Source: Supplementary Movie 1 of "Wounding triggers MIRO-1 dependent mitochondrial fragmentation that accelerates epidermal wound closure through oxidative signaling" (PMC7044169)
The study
The authors wound the skin (epidermis) of living C. elegans with a laser or a needle, film it, and test whether and how mitochondria respond and whether they matter for wound closure.

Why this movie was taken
It is part of the basic description of epidermal mitochondria with and without a femtosecond laser wound, in adult worms with no mutation named. The grey signal is mito::GFP, a GFP targeted to the mitochondrial matrix and expressed in the adult epidermis (col-19 promoter). Spinning disk confocal. Two panels: top labelled "unwounded", bottom labelled "wounded". The white arrow in the bottom panel probably marks the wound site, but the text does not say so, nor in which frame the laser was fired. Each panel has its own clock: the top runs from 0 to 9.729 s, the bottom from 00:00 to 01:18 (read as min:s), so the panels do not run at the same speed. 40 frames. Scale bars 10 µm.

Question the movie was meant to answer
What do epidermal mitochondria look like over time in unwounded and laser-wounded skin, and does anything differ, when and where?

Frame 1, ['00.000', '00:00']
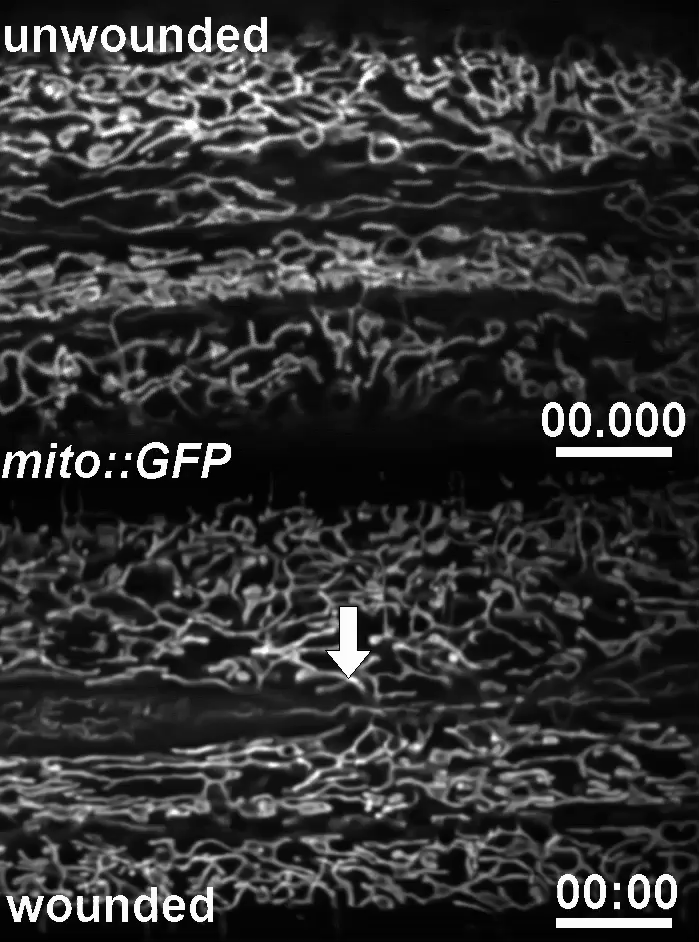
The adult worm's skin is mostly one giant syncytium, hyp7, a thin sheet that secretes the cuticle and seals the body. With few internal cell borders, damage at one point exposes a large shared cytoplasm, which must be plugged and repaired locally. In other work on this epidermis, wounding raises cytosolic calcium and actin gathers around the wound to close it. Mitochondria could take up that calcium, make ATP and release reactive oxygen species, and their shape, set by fusion and fission, may change with these demands. The experiment asks whether a laser wound alters them, and how fast and how far from the injury.

For now, both epidermises hold a well-connected mitochondrial population: mito::GFP fills long, branching tubules with some loops, so fusion probably keeps pace with fission. The tubules crowd and branch in some lengthwise bands, and run sparse and parallel to the body axis in others, probably where the epidermis thins over muscle or adjoins the seam. At the arrow, tubules remain thin and continuous, with no gap or cluster of fragments. The wounded animal therefore shows no mitochondrial damage yet, either because the laser has not fired or because the response has not begun.

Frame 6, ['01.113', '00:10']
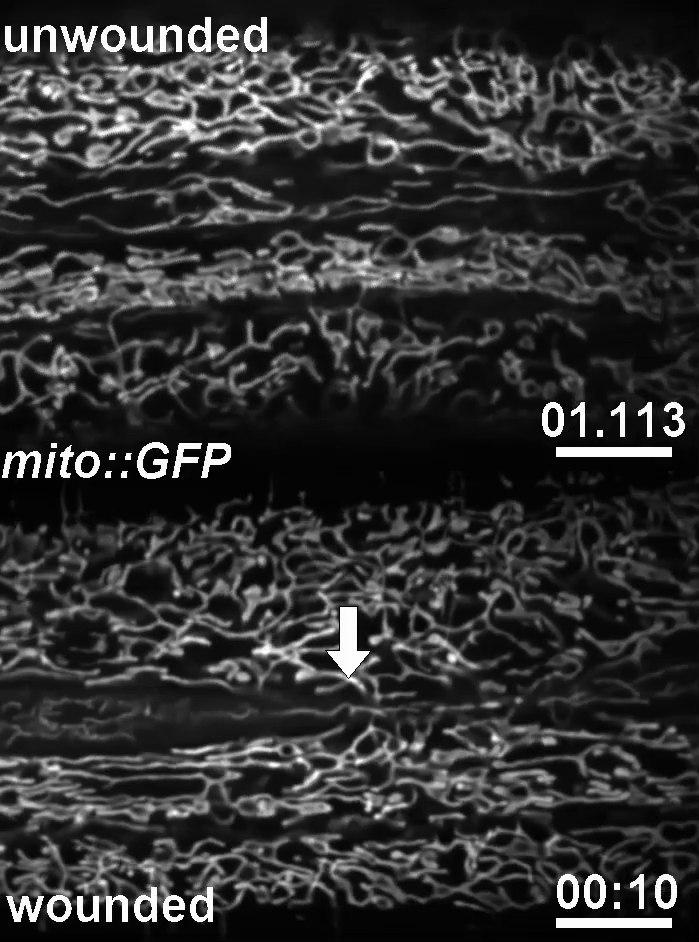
Neither epidermis visibly remodels its mitochondria over this interval. In the wounded animal, the same branches and loops persist for 10 s with only slight local flexing, and the tubules at the arrow stay thin and unbroken. Fusion, fission and motor-driven transport are therefore slow here, or too small to resolve, and the tubules are probably held in place by the cytoskeleton and other organelles in the thin syncytium.

This makes it more likely that the laser has not yet fired: a femtosecond pulse would be expected to destroy or bleach matrix GFP at its focus at once, and no such gap appears. A delayed response to an injury too small to see remains possible. If the laser is still to come, these 10 s are the animal's own baseline, and a better one than the unwounded panel, which has covered only 1.1 s and cannot rule out slower spontaneous change.

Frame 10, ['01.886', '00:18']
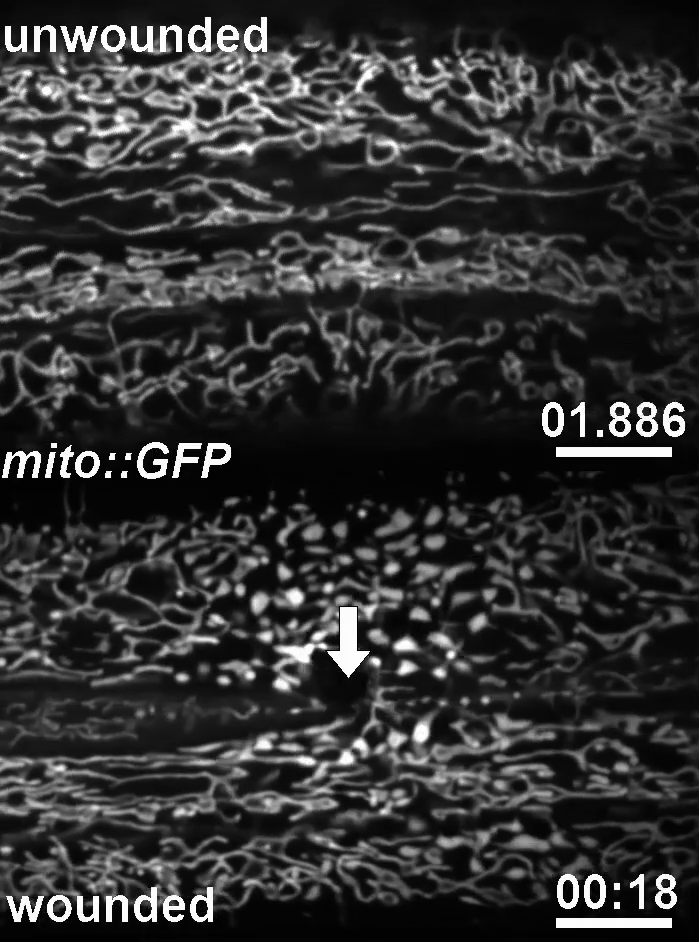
The laser has now injured the wounded epidermis, and its mitochondrial network breaks up around the wound within seconds. By 00:12, matrix signal is gone from a patch about 5 µm across at the arrow, through destruction, bleaching or displacement, and nearby tubules on one side are already short, bright beads. Tubules on the opposite side are drawn toward the gap but stay continuous, then begin to bead and round up by 00:16 to 00:18. In the dim lengthwise band that the wound interrupts, the thin tubule breaks by 00:14 into a row of small beads on both sides of the gap, with little swelling. Fragmentation now reaches roughly 10 to 15 µm from the wound, while more distant tubules mostly remain long and branched.

This outward spread after the hit suggests a signal moving through the shared cytoplasm, probably calcium entering at the wound, rather than direct laser damage alone; in other work, wounding raises calcium in this epidermis through the channel GTL-2 (PMC9712903). Outside the band, many fragments are wider than the original tubules, so matrix swelling probably accompanies division; osmotic shock or permeability transition could contribute. mito::GFP cannot separate these causes or show whether fission proteins act. The unwounded network is unchanged, but over only 0.8 s.

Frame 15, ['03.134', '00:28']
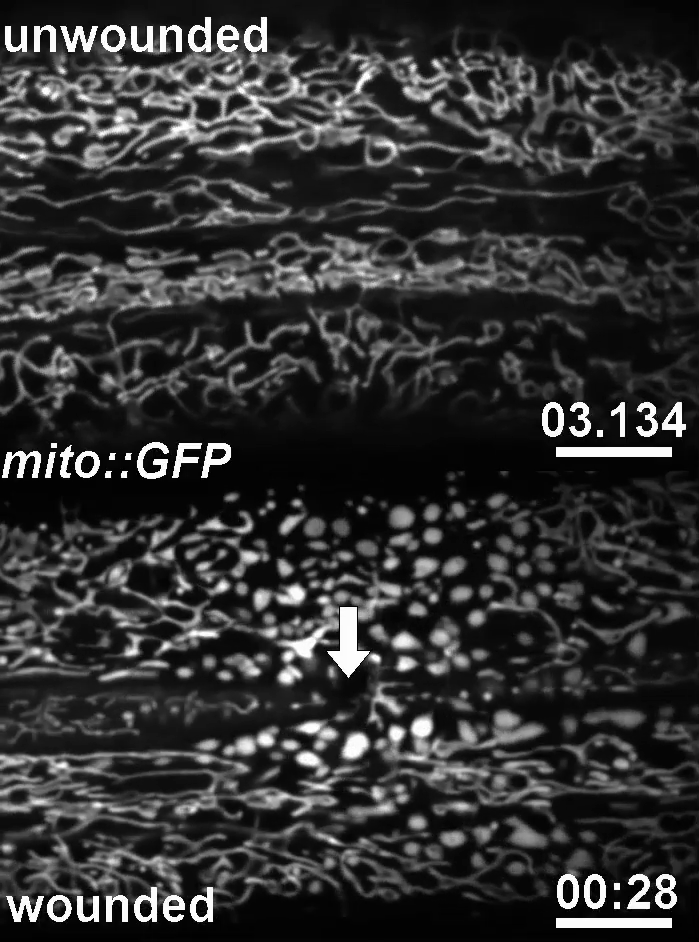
The mitochondrial response keeps spreading through the wounded epidermis, from about 10 to 15 µm at 00:18 to 20 µm or more on one side of the wound by 00:28. There, tubules that were still long and branched thicken, then become separate round or elongated bodies, while nearer fragments grow rounder and plumper; within 8 µm of the wound their mean width rises from about 0.66 to 0.78 µm. Rounding need not mean cutting: beside the gap, a small ring swells until its hole closes, leaving one large body. The dark gap narrows by about a third at 00:20, when a small bright body appears inside it, but this coincides with a slight tissue shift and is probably movement or focus, not closure.

The spread is not simply radial. Some thin tubules close to the wound persist, including a branched cluster beside the gap, but the loops that joined this cluster to the network round up and leave it isolated. Some lengthwise tubules also persist, while mitochondria beyond them swell. The signal therefore probably follows cytoplasmic continuity, depth or local calcium handling; the persisting tubules may lie in another compartment, such as the seam. An advance of roughly 1 µm/s could reflect a spreading ion change or delayed organelle responses to a faster signal.

The unwounded network stays tubular, but only 1.2 s has passed.

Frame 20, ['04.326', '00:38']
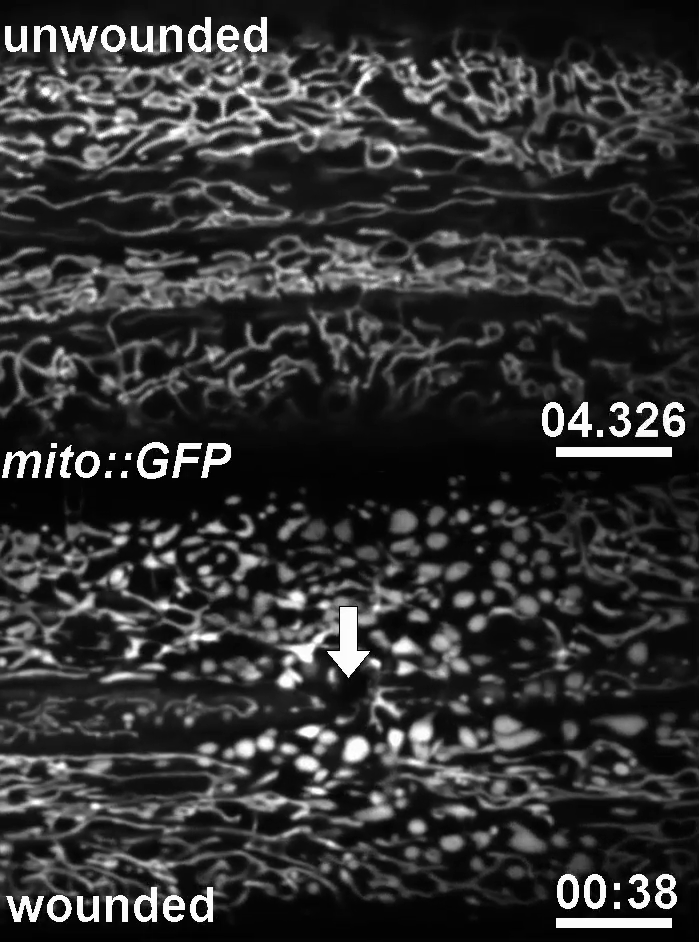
Swelling has slowed sharply in the wounded epidermis: near the gap, mean mitochondrial width stays close to 0.78 µm through these 10 s. The response still works on tubules at its margins, however. At the far edge of the swollen zone, an arched tubule thins beside a round body as that body grows and takes in an adjoining lump; by 00:38 a gap separates the arch into two pieces, and the loop at its end has collapsed into two bright bodies. On the other side, tubules 20 to 30 µm from the wound shorten and thicken. Division can therefore lag swelling by many seconds. The triggering signal has probably weakened with distance, through calcium buffering and pumping or early membrane sealing, although mitochondria alone cannot show this.

The fragments neither clearly restore tubules nor gather at the gap, so recovery has not begun. They still hold mito::GFP, which suggests that most inner membranes remain closed enough to retain matrix protein despite swelling; widespread rupture is unlikely. The isolated branched cluster beside the gap and the lengthwise tubules stay thin, which fits a separate compartment or lower sensitivity.

The unwounded network remains tubular, now over 4.3 s.

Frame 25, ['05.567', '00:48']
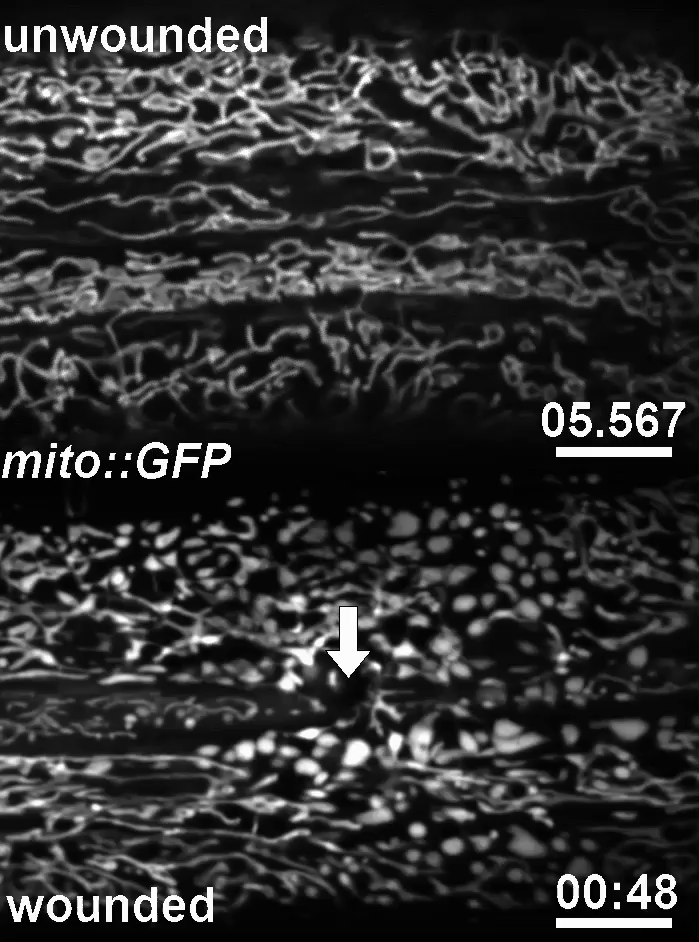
The wounded epidermis approaches a plateau: most of its mitochondria hold the fragmented, swollen state they took on in the first 20 s or so after the hit. Most bodies around the gap keep their sizes and neighbours for these 10 s, and lengthwise tubules farther along the body are not overrun. One large body beside the gap is an exception: it loses brightness, draws out a dim tail and becomes hard to separate from the body beneath it. It may be losing matrix contents or changing shape, but a small rise or fall of the tissue through the focal plane could look the same. A few margin tubules also thicken slightly.

Swelling that has largely stopped without general bursting or shrinking suggests that the matrix has reached a new ion and water balance. Clear refusion and transport toward the wound remain undetectable, and the gap persists. In other work on this epidermis, actin polymerization at the wound takes minutes (PMC7855202), so mitochondrial remodelling comes well before closure.

In the unwounded epidermis, tubules and loops keep their connections over 5.6 s while the tissue moves slightly, by 0.2 to 0.3 µm in this interval.

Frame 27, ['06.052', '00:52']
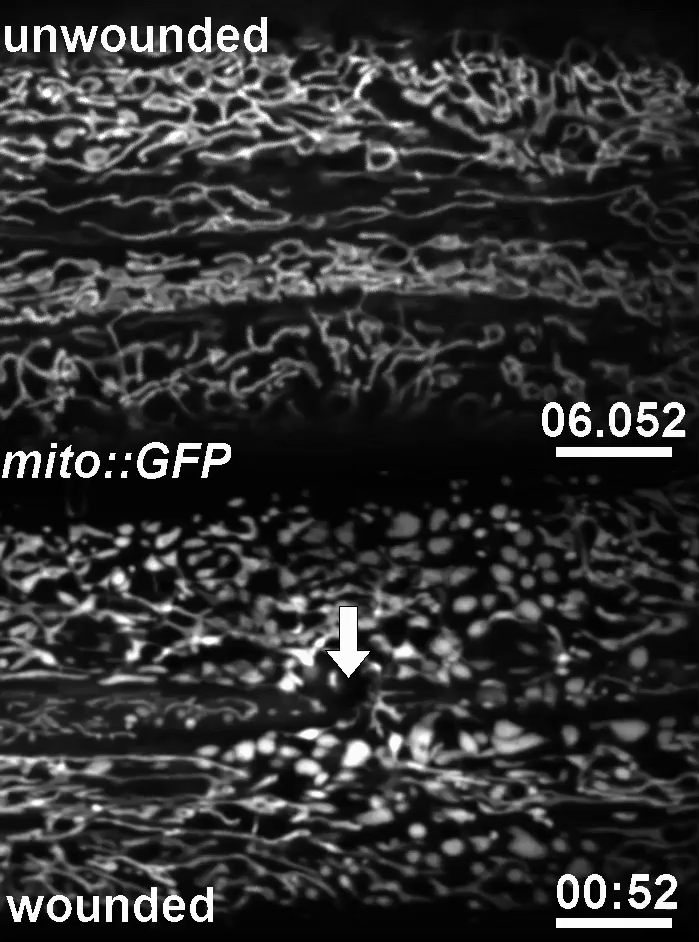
The wounded epidermis stays on its plateau, with no mitochondrion visibly dividing, swelling further, shrinking or rejoining over these 4 s. The round bodies beside the gap keep their outlines and neighbours, and the gap itself is unchanged.

Partly converted mitochondria have also stopped changing: at the far side of the swollen zone, one piece of the cut arch still runs into its rounder body, and the branched cluster beside the gap, although isolated from the network, is not cut further. Tubules therefore remain within and around the affected zone, so fission has not run out of targets. Remodelling more likely stopped because its trigger faded, or because the surviving tubules are less sensitive or lie in a separate compartment. Since the bodies do not shrink back, the swelling does not reverse promptly even if the trigger has gone.

The unwounded network remains tubular, but only 0.5 s has passed there.

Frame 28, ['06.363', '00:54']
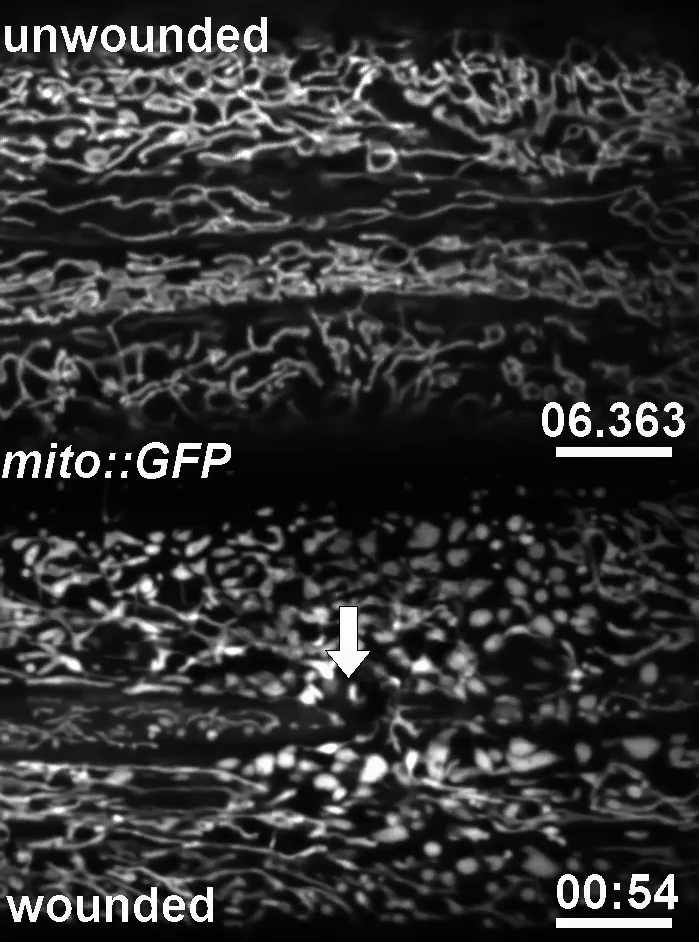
The wounded animal has moved, but its mitochondria have not changed state. Over these 2 s, the swollen bodies, branched cluster, lengthwise tubules and gap all shift together by about 1.6 to 2.7 µm. On one side of the wound the shift runs mostly along the body axis, by up to 2.6 µm; on the other it is only about 1 µm lengthwise and at least as large sideways. The skin in view therefore shortens lengthwise by roughly 3 to 4% at most and widens slightly. This suggests a small contraction of the body-wall muscles under the epidermis rather than motor-driven transport or contraction of the wound edge, either of which should rearrange mitochondria relative to the gap.

The gap moves with its neighbours and no longer lies exactly at the arrow tip, so it belongs to the tissue. Even the rounded mitochondria keep their order during the movement, so they are probably still held by cytoplasm or cytoskeleton. No division, further swelling or rejoining is visible, and the plateau continues.

The unwounded network is unchanged over 0.3 s.

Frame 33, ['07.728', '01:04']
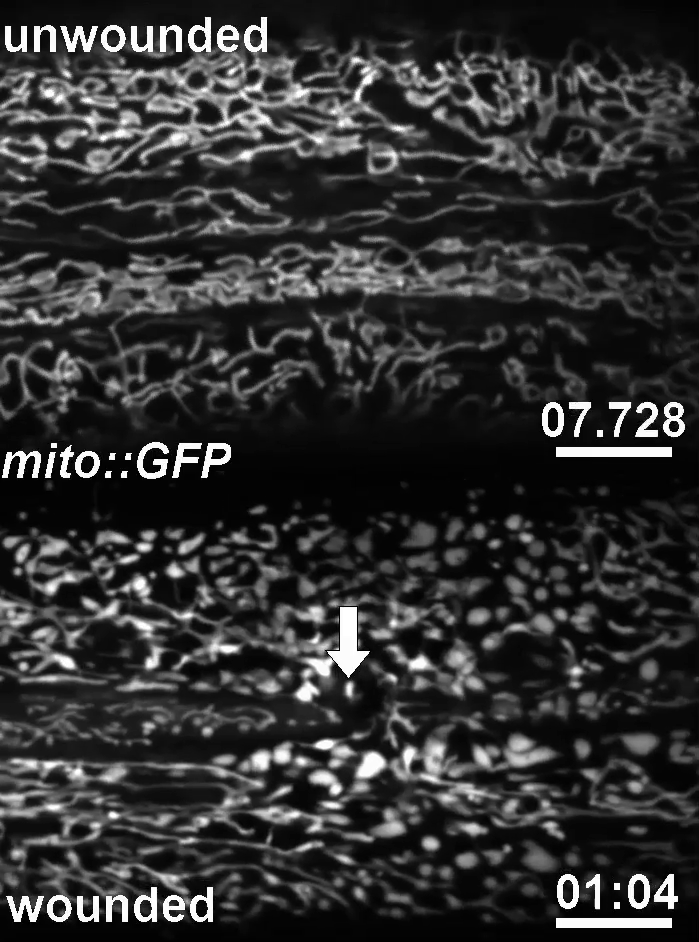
The wounded animal slowly relaxes from its contraction, and its mitochondria stay in their fragmented, swollen state, now more than 50 s after the hit. The tissue moves back by up to 0.7 µm, most where it had shifted furthest and hardly at all lengthwise at the other end, so the skin lengthens again. Muscle relaxing under the epidermis explains this graded return better than drift of the whole animal. No body visibly divides, bursts, shrinks or rejoins a neighbour during the stretch, and the gap neither closes nor attracts mitochondria.

In the dim lengthwise band that ends at the gap, the beads formed soon after the hit remain small and separate, while mitochondria farther along are still thin tubules. This band probably feels the injury only close to it, and its mitochondria divide or break there with little swelling, so fragmentation and swelling may be partly separable.

The unwounded network stays tubular over 7.7 s. That now matches the 6 to 8 s in which mitochondria near the wound fragmented, making spontaneous remodelling an unlikely explanation for that early phase, though the later plateau still lacks an equally long control.

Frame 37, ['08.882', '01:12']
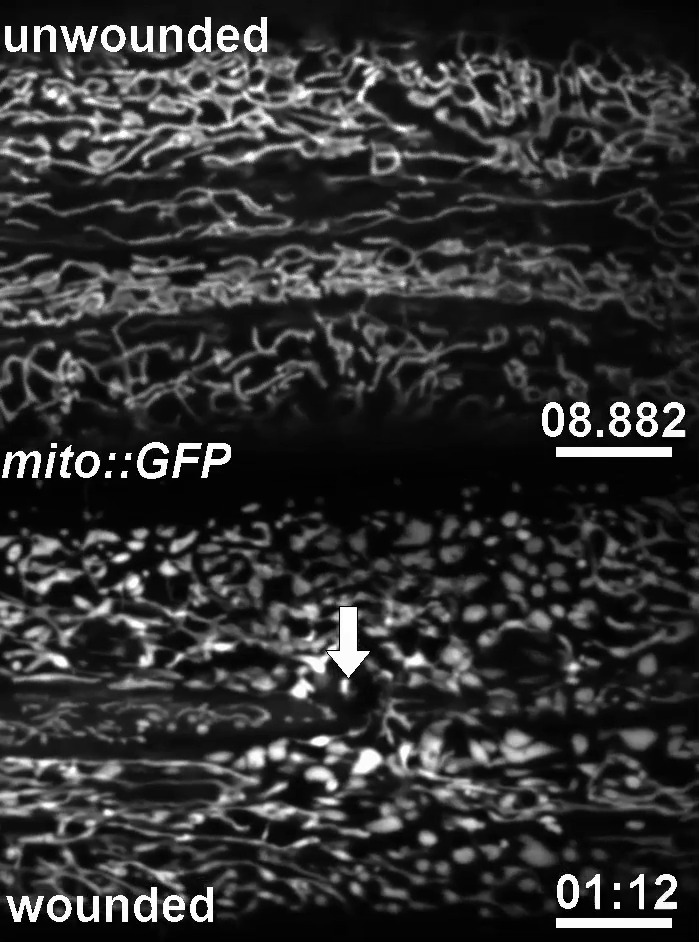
The wounded epidermis remains on its mitochondrial plateau about a minute after the hit, while the tissue goes on relaxing. Over these 8 s the skin returns by a further 0.2 to 0.7 µm lengthwise, again most where it had shifted furthest, so most of the shortening seen at 00:54 has now been recovered. Through this slow stretch the swollen mitochondria keep their outlines and neighbours, the small bright body inside the gap travels with the tissue, and the gap does not close. Neither refusion nor transport toward the wound has begun at a visible scale, so this state outlasts the few seconds it took to form.

One bright, swollen body beside the gap still tapers into a thin tail reaching toward the branched cluster. If that tail is continuous, part of a mitochondrion can swell without being cut off. Together with the lengthwise band, where mitochondria are beaded but hardly swollen, this supports swelling and division being partly separate responses, probably to a shared upstream change such as calcium.

The unwounded mitochondria stay tubular over 8.9 s, with only slight flexing of a loop.

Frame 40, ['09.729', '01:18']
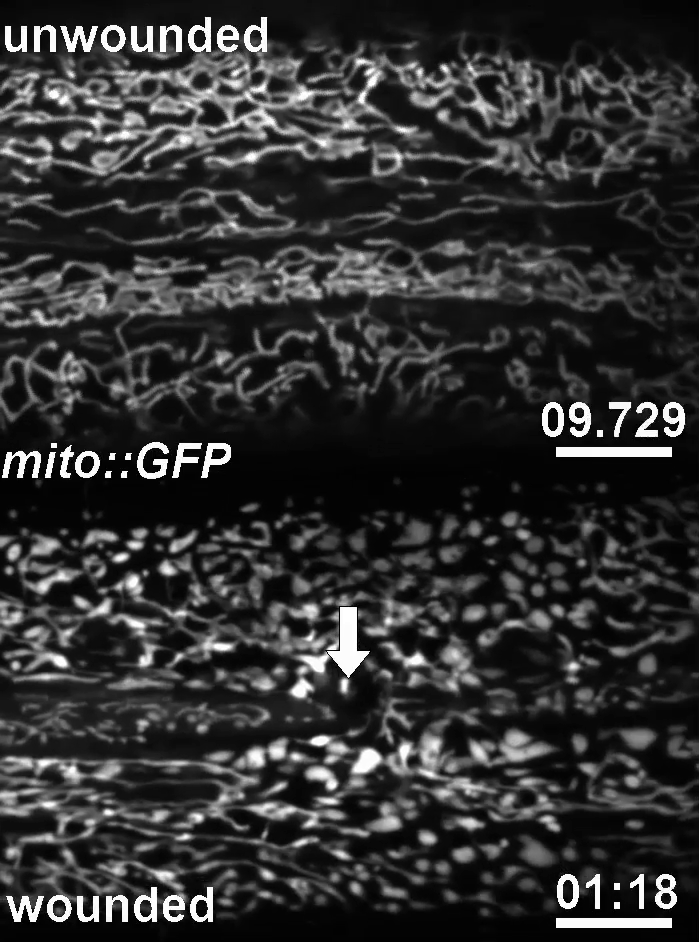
The wounded epidermis ends the movie still on its plateau: over these last 6 s no mitochondrion visibly divides, swells, shrinks or rejoins a neighbour, and the gap stays open. About 66 s after the hit, swollen bodies still surround the wound, while the branched cluster beside it and the lengthwise tubules farther along the body remain thin.

The response is therefore a fast switch, mostly complete within 15 to 25 s, followed by roughly 40 s or more without visible recovery. Its reach of 20 µm or more beyond a gap a few micrometres wide favours a signal through the shared cytoplasm. Calcium remains the likely candidate, but neither it nor the fission machinery is tested here, nor is any effect on closure.

The unwounded mitochondria stay tubular to 9.7 s. With the wounded animal's own 10 s baseline, this links the rapid remodelling to injury, but cannot exclude slower effects of imaging during the plateau.

